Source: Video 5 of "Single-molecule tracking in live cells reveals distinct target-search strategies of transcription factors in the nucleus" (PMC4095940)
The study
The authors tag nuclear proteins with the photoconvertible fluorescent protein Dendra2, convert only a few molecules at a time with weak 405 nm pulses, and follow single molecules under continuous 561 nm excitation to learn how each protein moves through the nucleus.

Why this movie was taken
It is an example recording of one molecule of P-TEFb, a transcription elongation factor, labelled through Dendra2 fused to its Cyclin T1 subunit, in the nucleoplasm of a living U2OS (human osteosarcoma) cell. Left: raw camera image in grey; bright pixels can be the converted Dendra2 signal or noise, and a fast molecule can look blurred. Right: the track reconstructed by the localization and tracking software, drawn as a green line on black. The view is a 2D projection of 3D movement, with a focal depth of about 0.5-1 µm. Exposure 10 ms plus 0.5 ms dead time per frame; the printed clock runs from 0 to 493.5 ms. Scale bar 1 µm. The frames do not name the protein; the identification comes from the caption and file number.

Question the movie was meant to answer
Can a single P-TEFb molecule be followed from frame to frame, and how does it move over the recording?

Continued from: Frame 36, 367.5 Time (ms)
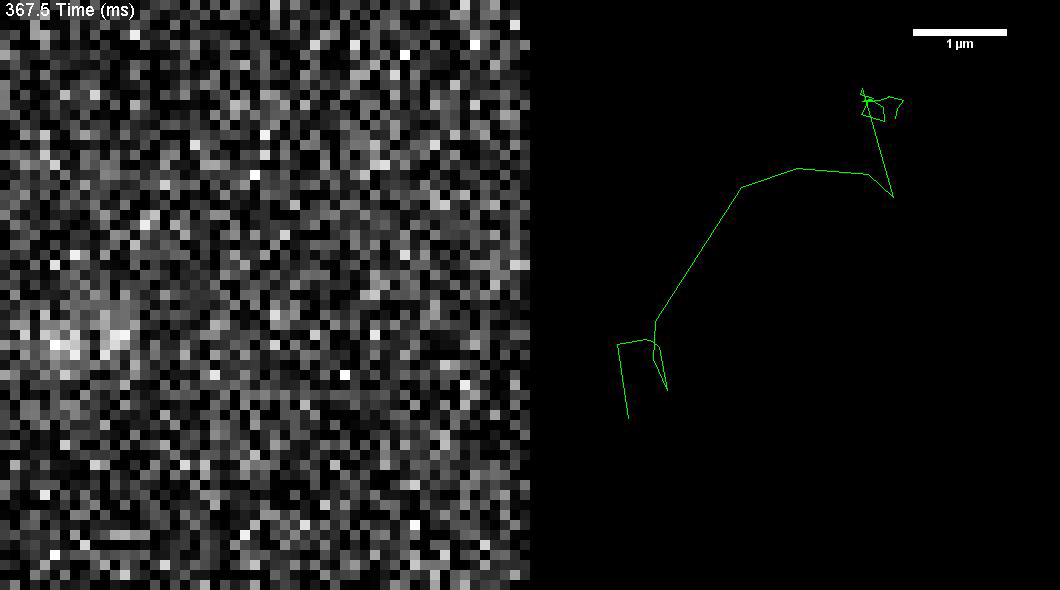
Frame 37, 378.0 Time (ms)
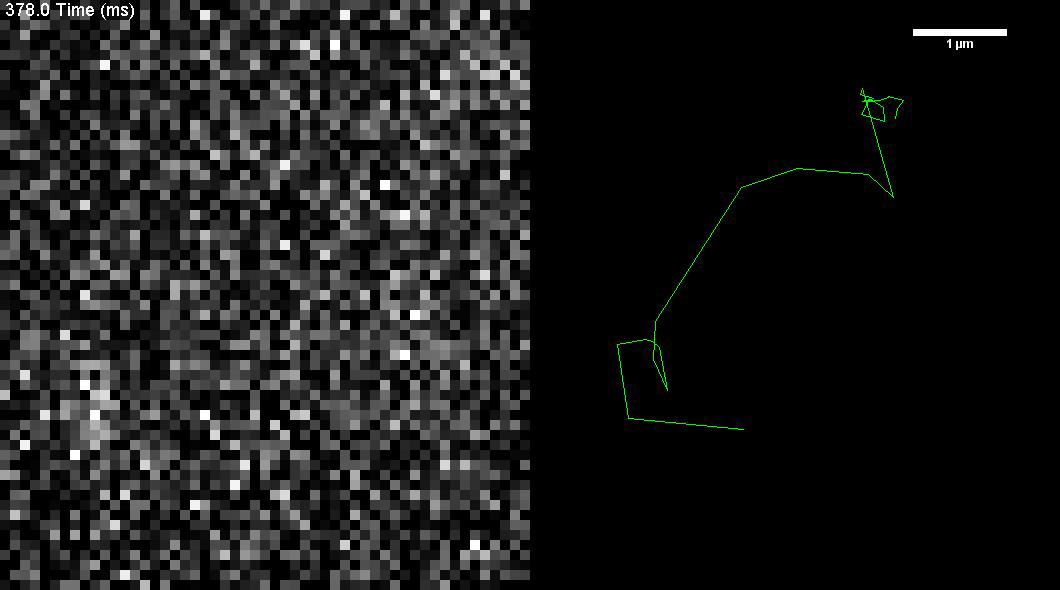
The tracked P-TEFb molecule has resumed fast motion, so whatever slowed it for about 20 ms did not hold it. The camera supports the pending step of about 0.8 µm: both earlier lobes are gone, and one dim, patchy signal now lies around the tracked position, about 4.2 µm from the region first explored. The signal is stretched over roughly 0.8 µm, mostly along the net step, as diffusion during the exposure would produce, though defocus may add to the dimming.

A step this long has a chance of about 5% at 5 µm²/s and 20% at 9 µm²/s, so it fits the mostly unbound motion estimated earlier. The replacement of two lobes by one signal favours a single molecule last exposure, although a second could have gone dark.

The track's next step, about 1.2 µm and sharply sideways, is unconfirmed. It has roughly a 3% chance at 10 µm²/s, and only isolated bright pixels, indistinguishable from noise, lie near its endpoint now.

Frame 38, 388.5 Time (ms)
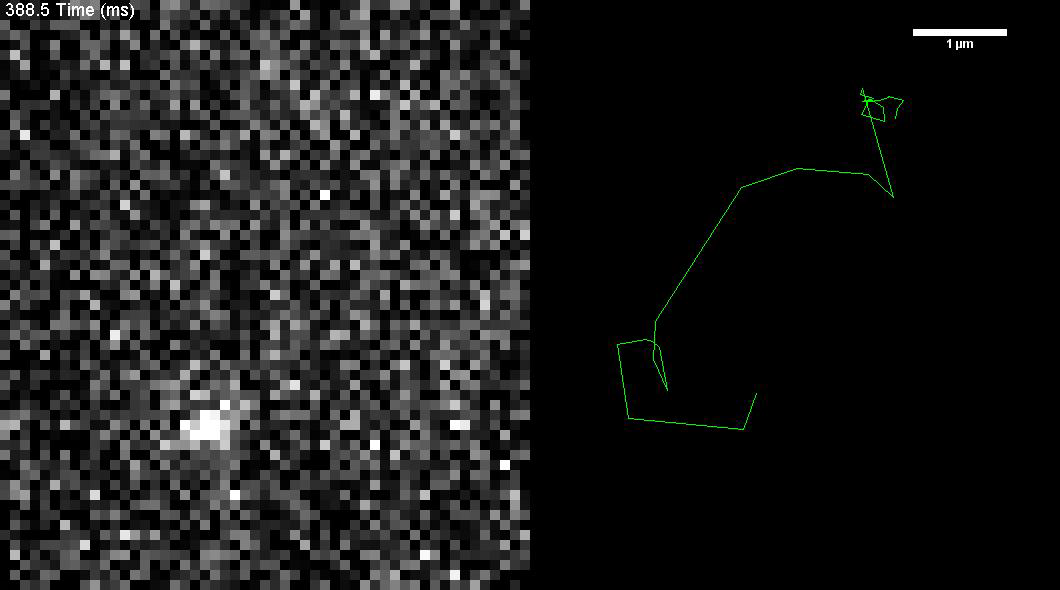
The tracked P-TEFb molecule has either made another long, largely unbound step or been replaced by a second molecule. The camera confirms bright signal at the pending endpoint, about 1.2 µm sideways, while the previous position has gone dark; that exchange fits one molecule relocating. The step brings it to about 3.7 µm from the region first explored, slightly nearer than before, so the motion is not persistently outward.

The signal has changed from dim and patchy to a bright, compact core with a fainter halo. One molecule slowing and returning to sharp focus would do this, but so would fresh photoconversion as the first left focus or went dark. Most of the light comes from within about 0.5 µm and no trail crosses the gap, which sits uneasily with 1.2 µm covered between successive exposures. Unlike at the 1.6 µm link, no early cluster argues for a second molecule.

The track's next step, about 0.4 µm, is unconfirmed and ordinary for fast diffusion.

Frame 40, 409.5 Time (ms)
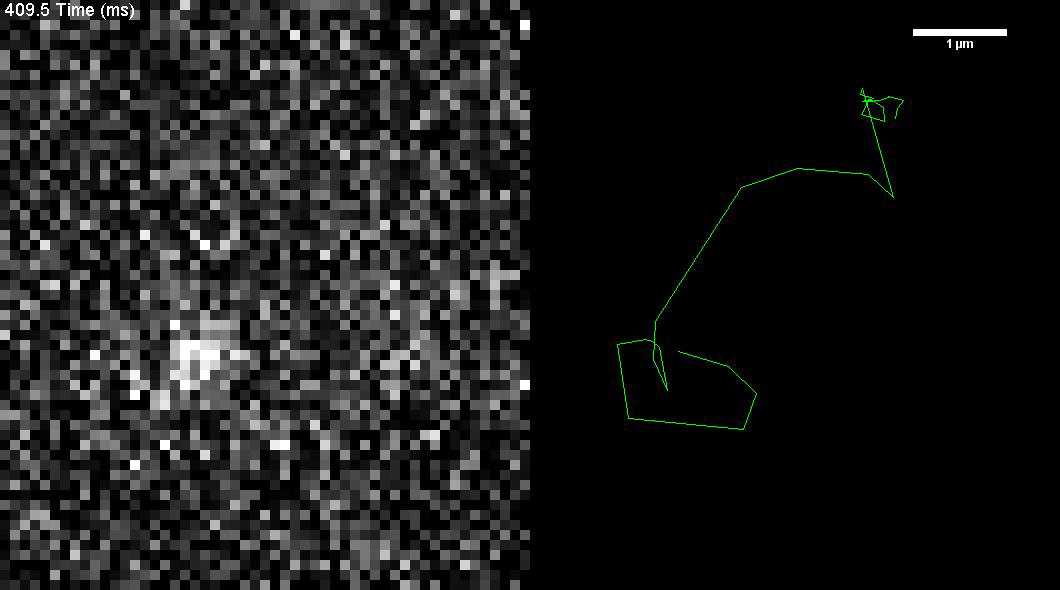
The tracked P-TEFb molecule keeps diffusing fast and is curving back toward ground it covered earlier. The camera supports two successive steps of about 0.4 µm each, ending about 3.2 µm from the region first explored. Each corresponds to roughly 4 µm²/s, ordinary for mostly unbound motion and against stable chromatin binding.

At 399 ms the signal has a core about 0.6 µm long close to its last position, with fainter light trailing to roughly 1.5 µm in all, largely along the net step and as far as the level it reaches next. Movement during the exposure would produce this, perhaps with some defocus. By 409.5 ms it is brighter and about 0.5 µm across, so the molecule has probably slowed or come back into focus. Signal in three successive exposures makes a real molecule here likely, without settling the 1.2 µm link before it.

The next tracked step, about 0.55 µm and unconfirmed, would end roughly 0.2 µm from where the track lingered near 336 ms. Obstacles or weak local interactions could favour such a return, but a free random walk also loops, and in projection the molecule may be at a different depth.

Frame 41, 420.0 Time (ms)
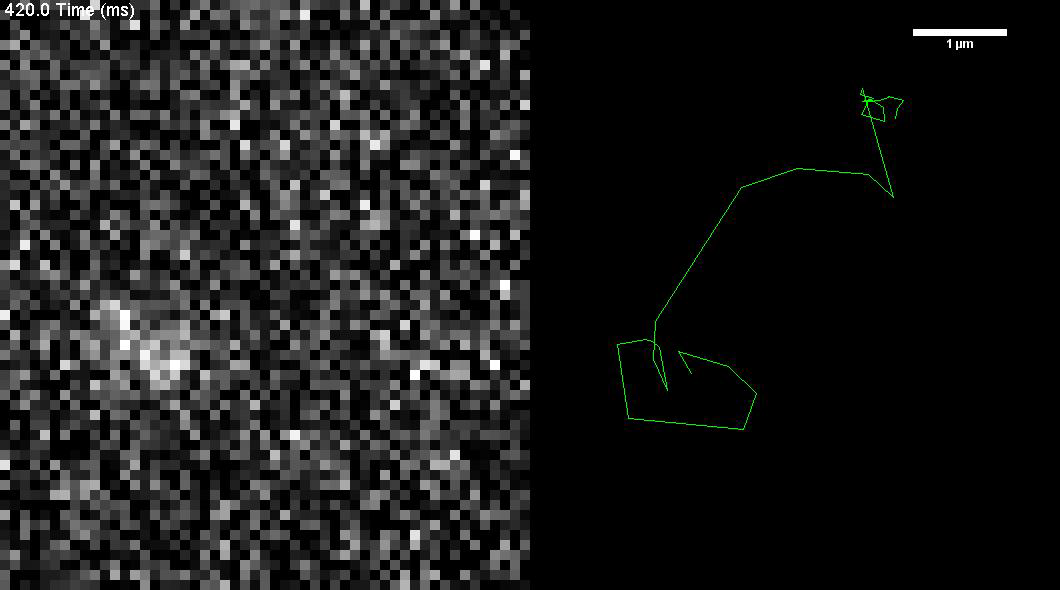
The tracked P-TEFb molecule is still moving fast and now overlaps ground the track crossed about 85 ms earlier, apparently closing a loop. The camera supports the pending step of about 0.55 µm in direction, but the distance is uncertain. The signal is less sharp and stretched over roughly 1 µm, with two lobes about 0.65 µm apart, and the tracked position falls between them. Measured to the larger lobe alone, the step is nearer 0.35 µm, so the implied rate is about 3-7 µm²/s, again mostly unbound. Faint signal bridges the lobes and their summed light has not clearly changed, fitting one molecule moving during the exposure, though a second molecule or noise could supply the smaller lobe.

The endpoint lies about 0.2 µm from where the track lingered near 336 ms. One return among several earlier positions is weak evidence for local retention, and if the 1.2 µm link is wrong, it is no return at all. The next tracked step, about 0.25 µm back toward the larger lobe, is unconfirmed.

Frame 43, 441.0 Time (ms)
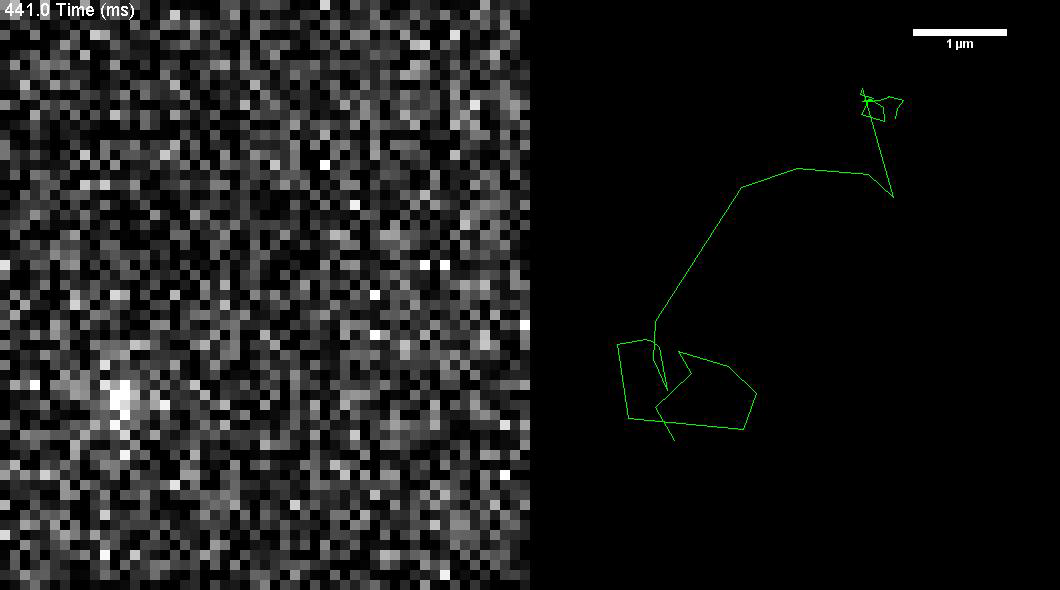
The tracked P-TEFb molecule keeps diffusing largely unbound, but within an area it has already visited. By 430.5 ms the two lobes have merged into one broad patch, favouring a single molecule at 420 ms, and its position supports the pending 0.25 µm step. By 441 ms it has moved about 0.5 µm to a bright, compact spot, about 4 µm from the region first explored. These steps imply roughly 1.5 and 6 µm²/s. The sharper image suggests slowing or better focus, but one exposure cannot show binding.

The molecule has also moved away from where the track slowed near 336 ms, so that return did not hold it. Since 304.5 ms the track has ranged over about 1.5 by 1.2 µm. Local obstacles could favour such looping, yet its net displacement of about 0.9 µm is ordinary for 136 ms of free diffusion at 5 µm²/s, so confinement is not required, even if the 1.2 µm link is correct.

The next tracked step, about 0.4 µm, is unconfirmed.

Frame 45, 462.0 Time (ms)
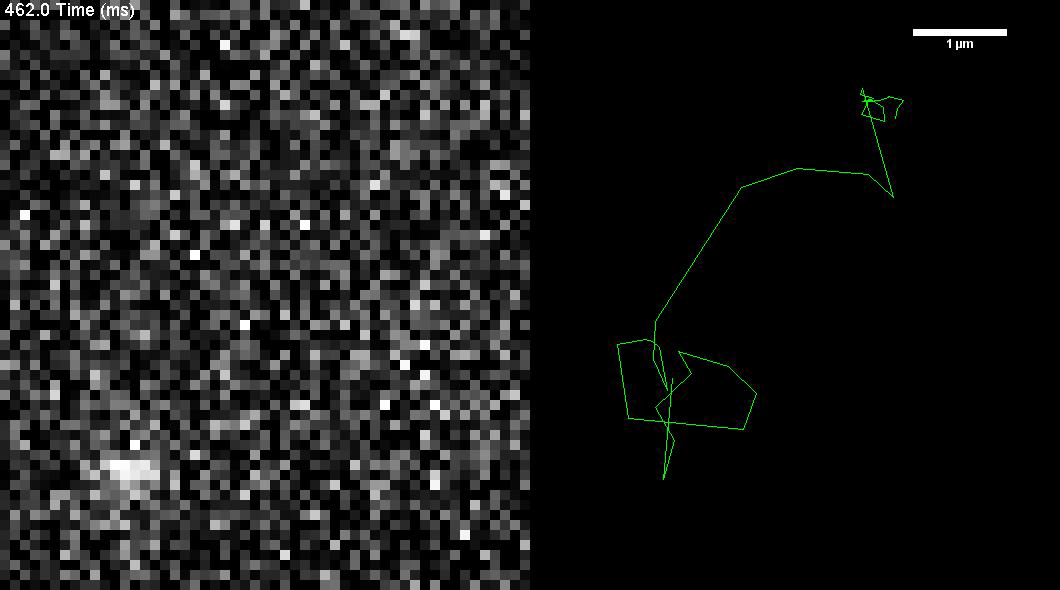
The tracked P-TEFb molecule keeps diffusing fast and leaves the area it had been looping through, so that area was not a strict confinement zone. The camera supports two successive steps of about 0.4 µm, each equivalent to roughly 4 µm²/s, taking it about 4.6 µm from the region first explored, its greatest distance so far. It now lies about 0.5 µm beyond the previous edge of its recent range, and its net displacement of about 1.7 µm since 304.5 ms is what free diffusion at 5 µm²/s would typically give.

At 451.5 ms its signal is diffuse and stretched over about 1 µm, including toward its next position, as motion during the exposure would produce. By 462 ms it is bright and compact again, so the sharper image at 441 ms did not mark lasting binding.

The next tracked step, about 1.1 µm back toward where the track slowed near 336 ms, is unconfirmed; it has about a 6% chance at 10 µm²/s, and no distinct signal lies there yet.

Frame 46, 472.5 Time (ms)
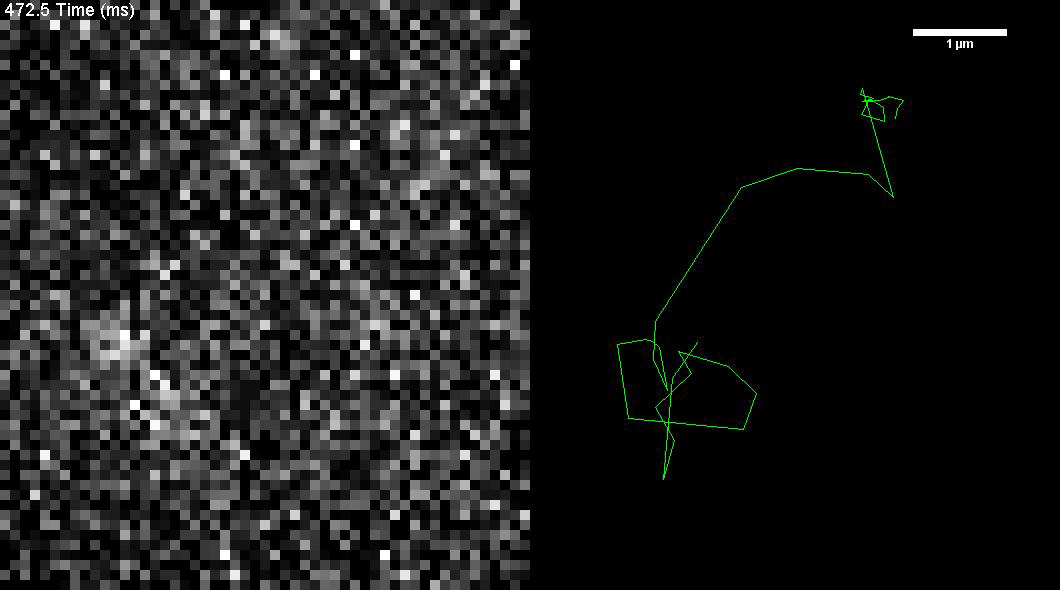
The tracked P-TEFb molecule probably makes another long, largely unbound step and re-enters the area it had just left, but this link is again uncertain. The camera supports the pending step of about 1.1 µm in direction: the bright spot at the previous position is gone, and weak signal spans roughly 1 µm in two lobes about 0.7-0.8 µm apart, with the tracked position between them. Measured to the nearer, fainter lobe, the step is about 0.9 µm, which has about a 15% chance at 10 µm²/s.

The two lobes together carry the same light as the single spot one exposure earlier, which fits one molecule sweeping through during the exposure better than two molecules shining side by side. However, no clear trail joins the old spot to this signal, so replacement by a newly converted molecule remains possible.

The tracked position lies about 0.2 µm from the one at 430.5 ms. Obstacles or weak interactions could favour such a return, but free diffusion also recrosses its path. The next tracked step, about 0.5 µm, is unconfirmed.

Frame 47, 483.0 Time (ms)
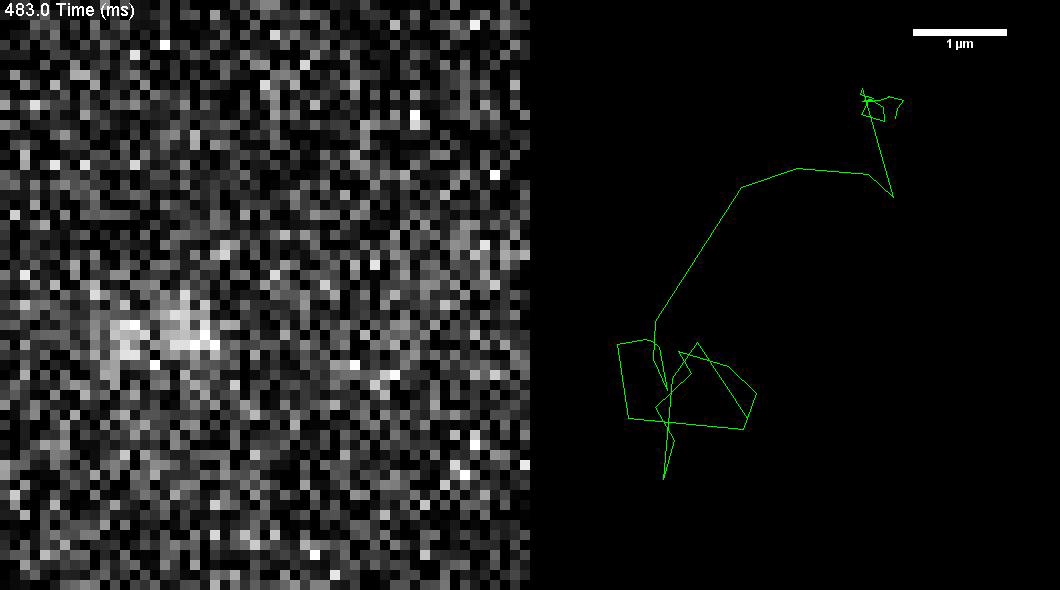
The tracked P-TEFb molecule keeps moving fast, probably mostly unbound, through ground the track has already crossed. The camera supports the pending step of about 0.5 µm in direction, though its signal again forms two lobes about 0.65 µm apart, with the tracked position between them and nearer the larger, brighter one. The implied rate is about 5 µm²/s, or roughly 12 µm²/s if that brighter lobe marks the true endpoint.

The smaller lobe lies within about 0.1 µm of the brighter lobe at 472.5 ms, while the other earlier lobe has dimmed. One molecule could have swept to that spot, lingered briefly and then left, which strengthens a single-molecule reading of both exposures. However, a slower molecule staying there while another moved past would look similar.

The tracked position is about 0.2 µm from the one at 420 ms, still compatible with a free random walk. The next tracked step, about 0.95 µm, is unconfirmed; it has about a 12% chance at 10 µm²/s.

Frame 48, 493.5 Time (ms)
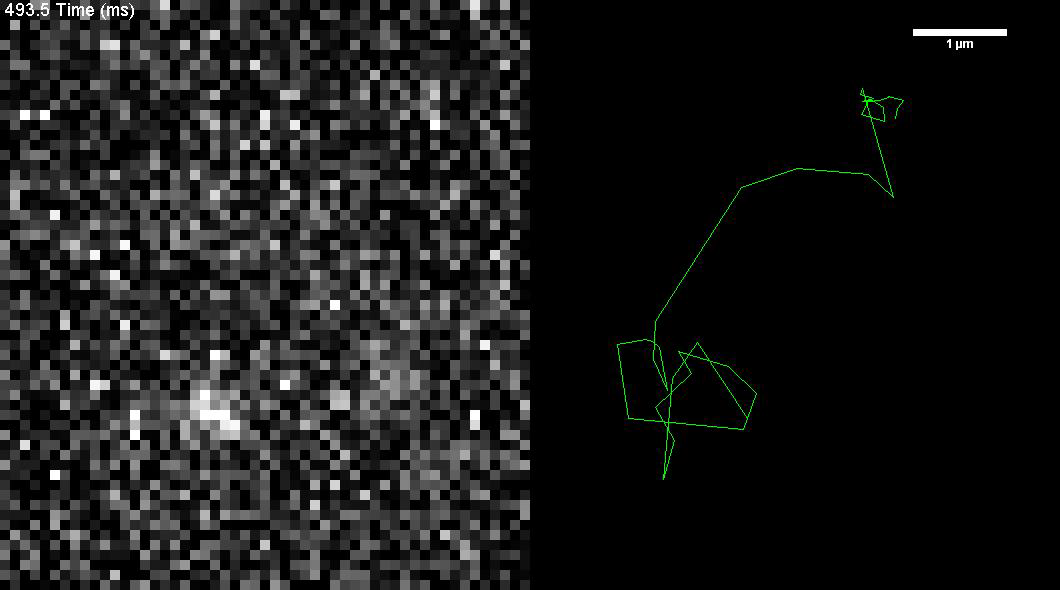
The tracked P-TEFb molecule ends the recording still in fast, probably mostly unbound motion, back on ground it had visited about 105 ms earlier. The camera confirms signal at the pending endpoint, about 0.95 µm away and within 0.15 µm of the tracked position at 388.5 ms. Both earlier lobes have gone, which weakens the idea of a slower second molecule at the smaller one, though it could have gone dark. The spot is bright and slightly elongated, but no trail joins it to the old signal.

The track therefore shows about 150 ms of slow re-exploration, then fast, looping motion. Since 304.5 ms the positions stay closer together than the same step lengths in random directions usually would, with roughly a 3% chance. Repeated returns could do that and let P-TEFb resample nearby partners. But this window was chosen after the fact, and if the long links are wrong, the spread is ordinary for free diffusion at 5 µm²/s. One uncertain track cannot establish compact exploration.

The faint, broad signal that built up elsewhere after 63 ms is still there, within about 0.3 µm of its starting place. It could be an out-of-focus P-TEFb molecule held in place, or background.

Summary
P-TEFb must search crowded nucleoplasm for paused RNA polymerase II, combining diffusion with transient interactions. Sparse photoconversion lets Dendra2-Cyclin T1 reveal single complexes, but not kinase activity. No trackable molecule appears until 105 ms. P-TEFb then re-explores a region about 0.45 µm across until 252 ms, in short steps implying roughly 0.4-0.5 µm²/s. That is too mobile for stable binding, judged against the study's H2B recording, but slow for a free complex.

Its signal blurs from 241.5 ms, and by 262.5 ms lies about 1.2 µm away. Later steps mostly fit 4-10 µm²/s, probably largely unbound motion. If the links are right, P-TEFb travels outward until 304.5 ms, shifts little for about 20 ms around 336-357 ms while still blurred, then loops. It leaves the looped area by 462 ms and ends at 493.5 ms near its 388.5 ms position. The tracked molecule shows no lasting binding. The links at 262.5, 304.5 and 388.5 ms, and more weakly 472.5 and 493.5 ms, could join different molecules. A faint, broad signal 2.7 µm from the first region appears around 85-115 ms and stays put to the end; it may be an out-of-focus, retained molecule or background.

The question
The movie answers this partly. P-TEFb can be followed convincingly from 105 to 252 ms, where a mostly compact spot shifts in short steps. Runs at 262.5-294 and 399-462 ms are plausible, but the long links, especially 294-304.5 and 378-388.5 ms, are not proven: light already lies near the next endpoint at 294 ms, and no step of the study's free Dendra2 example reaches 0.9 µm. Movement is slow and local at first, then fast and looping. The 262.5 ms frame shows the change, while those at 420 and 493.5 ms show the track recrossing its own path. Since 304.5 ms the track is more compact than its own step lengths would usually give (about 3% by chance). That hints at local re-exploration, but the long, doubtful links drive it, so one track cannot establish constrained movement.

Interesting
First, P-TEFb may switch mobility near 241.5-262.5 ms, perhaps on release from weak interactions or a local obstacle. Two readings agree: longer steps, and a spot typically about one and a half times wider afterwards, near the width of free Dendra2. The width does not depend on the links, though defocus also widens it. Confidence is moderate, as a second molecule could mimic the switch. Sparser conversion and many tracks fitted with multistate models would test this, as would releasing P-TEFb from 7SK-HEXIM1 or blocking BRD4 binding.

Second, P-TEFb apparently stays visible for about 230 ms after the jump. At 5 µm²/s, a free molecule should usually leave a 1 µm slice within tens of milliseconds, and fast molecules are known to give short tracks for this reason (PMC5809147). However, the study's free Dendra2 example is followed for almost 300 ms at about 4 µm²/s, so long visibility is not special to P-TEFb. Choosing unusually long tracks, a deeper detection range or linked molecules could explain both. Three-dimensional tracking, or two-colour labelling to expose identity swaps, would separate them.

Third, repeated returns could mean P-TEFb resamples nearby partners. Other nuclear factors, such as p53, do show backward-biased, compact exploration (PMC10575952). Confidence is low here, and the short steps near 336 ms add little because the spot stays blurred. Turning angles and return frequencies across many tracks, compared with free Dendra2 and Cyclin T1 interaction mutants, would test it.

